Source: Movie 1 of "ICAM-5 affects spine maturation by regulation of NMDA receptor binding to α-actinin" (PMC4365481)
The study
The authors ask how the dendritic adhesion protein ICAM-5, NMDA receptors and the actin-crosslinking protein α-actinin relate to one another during dendritic spine maturation, using cultured mouse neurons with or without ICAM-5.

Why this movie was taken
It belongs to a set of four recordings, wild-type and ICAM-5 knockout neurons, each before and after NMDA. This file is most likely the wild-type neuron before NMDA. The file numbering leaves it unsure; it could instead be the wild-type recording after 20 µM NMDA. Embryonic mouse hippocampal neurons were transfected at 11 days in vitro with α-actinin fused to the far-red protein mKATE and imaged the next day by confocal microscopy (63× objective, 37°C). The single grey-scale panel shows mKATE-α-actinin; brighter means more of it. The paper describes dendritic shafts with protrusions (filopodia and spines). There are 13 frames. The before-NMDA recording covers 10 min, the after-NMDA one 20 min; frame interval and scale are not given, and no clock is visible in the frames supplied.

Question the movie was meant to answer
How is α-actinin distributed in the dendrites and their protrusions, and does its distribution or the shape of the protrusions change over the recording?

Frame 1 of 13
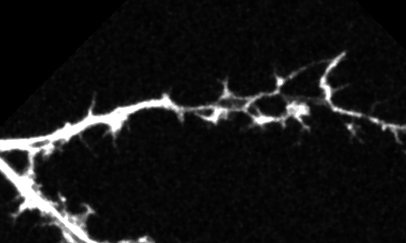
These are dendrites of a young hippocampal neuron, 12 days in culture, when filopodia search for axons and some begin turning into spines. Their shape depends on actin filaments, which α-actinin crosslinks into bundles and meshes; from other work, it also binds the cytoplasmic tail of ICAM-5, an adhesion protein that promotes filopodia and slows spine maturation (PMC5743933), and the GluN1 subunit of NMDA receptors (PMC4090192). If the two compete for α-actinin, which is the idea behind the study, receptor activity could shift where it is anchored. The recording asks whether α-actinin and protrusion shape stay put or change. This is almost certainly the wild-type cell before NMDA: 13 frames for 10 min, about 50 s apart if evenly spaced, while a 24-frame companion recording follows the same dendrites, as expected of the 20 min after NMDA.

At the start the dendrites look immature. mKATE-α-actinin fills the thick shafts to saturation, so shaft changes would be hard to detect, and volume adds to that signal. Slender filopodia carry much less, fading toward their tips, while their broad, triangular bases are bright, probably where an actin mesh feeds into the filopodium. Further out, thin dendritic processes carry bright, ragged swellings with several fine extensions, suggesting local accumulations of crosslinked actin. A few protrusions end in brighter knobs, but clear mushroom-shaped spines are scarce. A process also bridges the two thick dendrites; whether it joins them or merely crosses cannot be told.

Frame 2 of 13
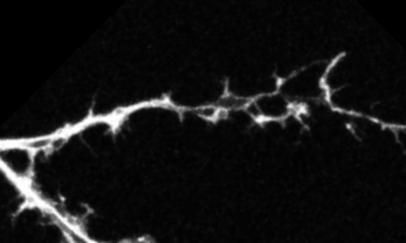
The dendrites keep their overall layout while the actin at their edges is remodelled locally, as expected of immature neurons in which filaments constantly assemble and disassemble. The long filopodia on the upper shaft hold their positions and nearly their lengths, so their α-actinin-rich bases act as stable roots over this interval. The smaller, ragged protrusions change more. Beside the bridging process, a lobed protrusion now has a thin strand arching back to the shaft, enclosing a clearer gap. On the lower dendrite's outer side, an arm that was already present with a forked, ragged end becomes a smoother taper and only slightly longer. Below the distal process, a small branched cluster has simplified to a knob with one main trailing extension, probably because fine side branches withdrew.

mKATE-α-actinin is dimmer almost everywhere, by about a fifth to a quarter in the fine processes both near the thick shafts and far out, and the shafts largely drop out of saturation. The empty background falls too, so this more likely reflects bleaching or a change in recording brightness than α-actinin leaving the dendrites, and it could also hide the faintest tips. No protrusion has clearly gained a spine head.

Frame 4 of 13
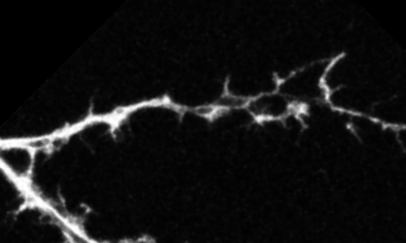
The dendrites keep their α-actinin-rich shafts and nodes in place while the fine actin extensions between them turn over. In the distal arbor, a thin strand that linked the process to a bright node fades and then breaks up, leaving short stubs on the node. This probably reflects disassembly of its actin bundle and withdrawal, although movement out of focus could look similar. The node itself stays bright, so the accumulation of crosslinked actin outlasts the extension. Nearby, a lobed swelling flattens against the shaft, and a thin filopodium at a branch point becomes shorter and thicker.

Growth occurs too: on the lower dendrite, a small knob gives way to a slender filopodium that persists, and a faint filament beyond the distal process lengthens. Gains and losses side by side suggest local actin remodelling rather than a concerted switch to spines. mKATE-α-actinin shows no obvious overall redistribution, and no stable spine head has formed.

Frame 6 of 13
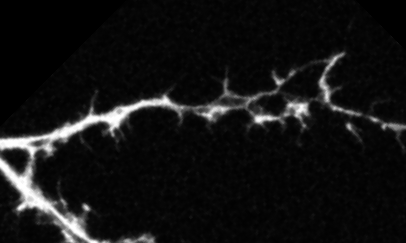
The dendrites keep remodelling protrusions individually, with fine tips extending at some sites while others shorten or condense. On the upper shaft, a filopodium lengthens from its α-actinin-rich base, and a thin new one rises from a bright node further along. The branch-point filopodium that had shortened and thickened becomes longer and thinner again, so that earlier change was reversible rather than a step toward a spine. These extensions probably reflect actin polymerising at the tips, with crosslinked actin at the base as an anchor.

On the lower dendrite, the outer tapering arm loses its branched tip and becomes a blunt, bright stub. On the opposite side, a hooked protrusion condenses into a compact, α-actinin-rich knob. This could be an early spine-like head, but a curled tip folding or turning toward the viewer would look similar, so it must persist to count. mKATE-α-actinin otherwise stays concentrated in shafts and nodes.

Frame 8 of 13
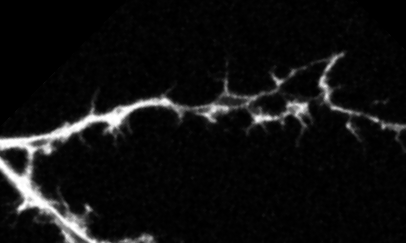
The dendrites still extend and reshape individual protrusions without settling them into spines. The filopodium on the middle of the upper dendrite reaches further than before, sending a very faint tip well beyond its denser stalk, while the stalk itself hardly lengthens. In the distal arbor, the large α-actinin-rich node stays put while a filopodium below it becomes a longer, continuous process, and the branch-point filopodium ends in a thin tip. All carry little mKATE-α-actinin toward their ends, consistent with actin polymerising at the tip ahead of the denser crosslinked part. Withdrawal occurs too: the faint filopodium beneath the proximal shaft shortens.

The compact knob on the lower dendrite is still bright midway through the interval, then becomes smaller, somewhat dimmer and irregular. That weakens the reading of it as an early spine head: its crosslinked actin may have loosened, or the tip turned or left focus. The knob with the trailing extension shows its thin neck to the shaft more clearly, supporting its being a dendritic protrusion. Beside the bridging process, the lobed protrusion loses its fine spikes and rounds up. mKATE-α-actinin otherwise keeps its distribution.

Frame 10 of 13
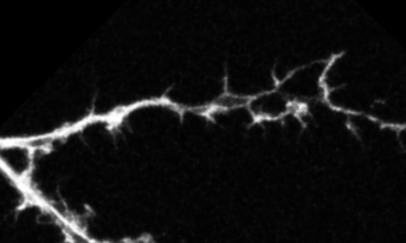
The dendrites withdraw some protrusions while extending others, so the actin in each protrusion still seems to be regulated separately. Below the large distal node, the filopodium that had grown into a long process shortens within the first part of the interval, back to about its earlier length, and does not regrow. The node keeps its α-actinin, supporting the idea that crosslinked actin outlasts the extensions it anchors. The bundle probably depolymerised and was drawn back, though the tip could have left focus.

The branch-point filopodium does the opposite, turning from a forked, irregular protrusion into a slender, upright one late in the interval, as a small swelling on the neighbouring process smooths out. A side filopodium on the distal process and the outer arm of the lower dendrite also become clearer and longer. In the mid-dendrite filopodium, the denser, α-actinin-rich part of the stalk advances outward beneath its faint tip, as if newly extended actin were being crosslinked.

The lower dendrite's knob is compact at first but opens into an irregular hook by the end, and beside the bridging process the rounded lobe becomes dimmer and irregular again, so neither rounding was lasting maturation into a spine head. mKATE-α-actinin otherwise remains concentrated in shafts and nodes.

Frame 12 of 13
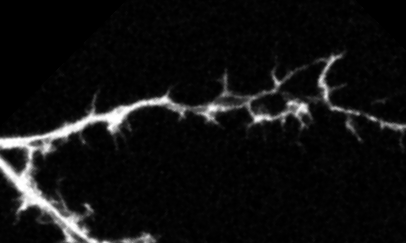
The dendrites keep cycling their protrusions between extended and compact states, with some filopodia pulling in and others extending while their bases stay rooted. The filopodium rising from the middle of the upper dendrite progressively loses its faint tip and shows a small side spike, but its denser stalk has grown longer, and mKATE-α-actinin is now slightly stronger in its outer half than lower down. The tip's actin probably withdraws while the stalk becomes more crosslinked, although this is not a spine head. The branch-point filopodium instead sends a faint tip further out, and the lower dendrite's outer arm reaches out a little more.

A faint filopodium beneath the proximal shaft kinks, shortens and ends in a slightly brighter tip. Its actin is probably depolymerising and folding back; a beginning spine head is possible but needs to persist. Beside the bridging process, the lobe pulls into a compact mass and sends out short spikes again, further evidence that its rounding was reversible. The lower dendrite's hooked protrusion regains a bright, curled tip, so α-actinin there condenses and loosens repeatedly, unless the tip is moving through focus. The distal node becomes more ragged, with short extensions, so its position is more stable than its shape. mKATE-α-actinin shows no general shift between shafts and protrusions.

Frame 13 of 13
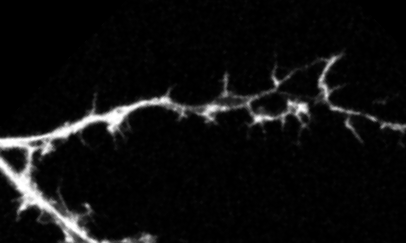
The dendrites end the recording much as they began it, with stable α-actinin-rich shafts and nodes and actin still turning over in the fine protrusions. The faint filopodium beneath the proximal shaft loses its brighter tip and tapers again, so the possible spine head did not persist. The upright filopodium on the middle of the upper dendrite drops its side spike and becomes a single stalk; it has lost its faint tip, but its dense stalk is about a third longer than at the start and carries more mKATE-α-actinin in its outer part than lower down, the reverse of its first-frame taper. The filopodium below the distal process smooths into a slender rod running up toward the shaft, probably as side branches withdrew. On the lower dendrite, a thin filopodium straightens and becomes more continuous, while the hooked protrusion keeps its curled tip, which still does not amount to a proven spine head.

Across the movie, mKATE-α-actinin shows no clear lasting shift between shafts and protrusions as a whole, the mid-dendrite stalk being a local exception, and no concerted spine maturation appears. That fits an unstimulated immature neuron, which shows how much remodelling occurs without added NMDA.

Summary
Immature dendrites explore their surroundings with actin-filled filopodia, and α-actinin crosslinks the filaments. From other work, it also links actin to ICAM-5 (PMC5743933) and the NMDA receptor subunit GluN1 (PMC4090192). Here, mKATE-α-actinin stays concentrated in shafts, most filopodial bases and ragged distal nodes from frame 1 to 13, while the thin extensions turn over. This is almost certainly the wild-type neuron before NMDA: 13 frames over about 10 min, or roughly 50 s per frame if evenly spaced.

By frame 4, a strand near the distal node breaks up and a slender filopodium lengthens on the lower dendrite. By frame 8, the filopodium in the middle of the upper dendrite has sent out a faint tip and one below the node has lengthened. By frame 10, the node's filopodium has shortened to its earlier length while the branch-point filopodium has become slender and upright. By frame 13, the mid-dendrite filopodium has lost its faint tip but kept a longer, denser stalk. Compact tips, such as the lower dendrite's hook, form and loosen. Actin assembly and disassembly at individual sites probably drive these changes, without a lasting transition to spines.

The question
The movie answers it largely for the resting state. α-Actinin is abundant in shafts, bases and nodes and usually sparse toward filopodial tips; the ratio of signal in the processes to that in the shafts shows no trend after frame 2. One filopodium is an exception: in the mid-dendrite stalk, α-actinin fades outward in frame 1 but is slightly stronger in the outer part by frames 12 and 13. Protrusion shape does change: filopodia lengthen and retract in both directions, and the lobe beside the bridging process rounds and becomes ragged again. No stable spine head appears.

Shafts saturated in frame 1 and partly afterwards, a drop in brightness after frame 1, a black level that varies between frames (lowest in frame 9, where faint tips are easily lost), possible focus shifts and the lack of a volume marker would hide modest redistribution. This recording alone cannot show the effect of NMDA or ICAM-5.

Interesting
1. One filopodium gains a denser stalk. In the mid-dendrite filopodium a faint tip extends (frames 6 to 8), the α-actinin-rich stalk then advances (frames 8 to 12) and ends about a third longer. Crosslinking may follow polymerisation and keep part of the gain. In the companion recording of the same dendrites, probably after NMDA, this stalk's outer α-actinin gathers into a bright bead, so its condensation may have begun before stimulation. Confidence in the behaviour is fairly high; the role of α-actinin is a guess from one example. Test: image with an actin probe and a soluble volume marker, then deplete α-actinin.

2. Neighbours behave oppositely. Between frames 8 and 10, the node's filopodium shortens while the branch-point filopodium straightens. Local calcium or contacts could control each one separately, or turnover could be random. Confidence is moderate, because tips can leave focus. Test: z-stacks with calcium imaging and labelled axons, analysing correlations between many neighbouring protrusions.

3. The distal node keeps its place but changes in outline. It could be a growth-cone-like ending or an adhesive contact with an unlabelled cell. Confidence in its persistence is high, but in its identity low. Test: stain afterwards for MAP2, ankyrin-G, presynaptic proteins and ICAM-5, and photobleach the node to measure α-actinin exchange.

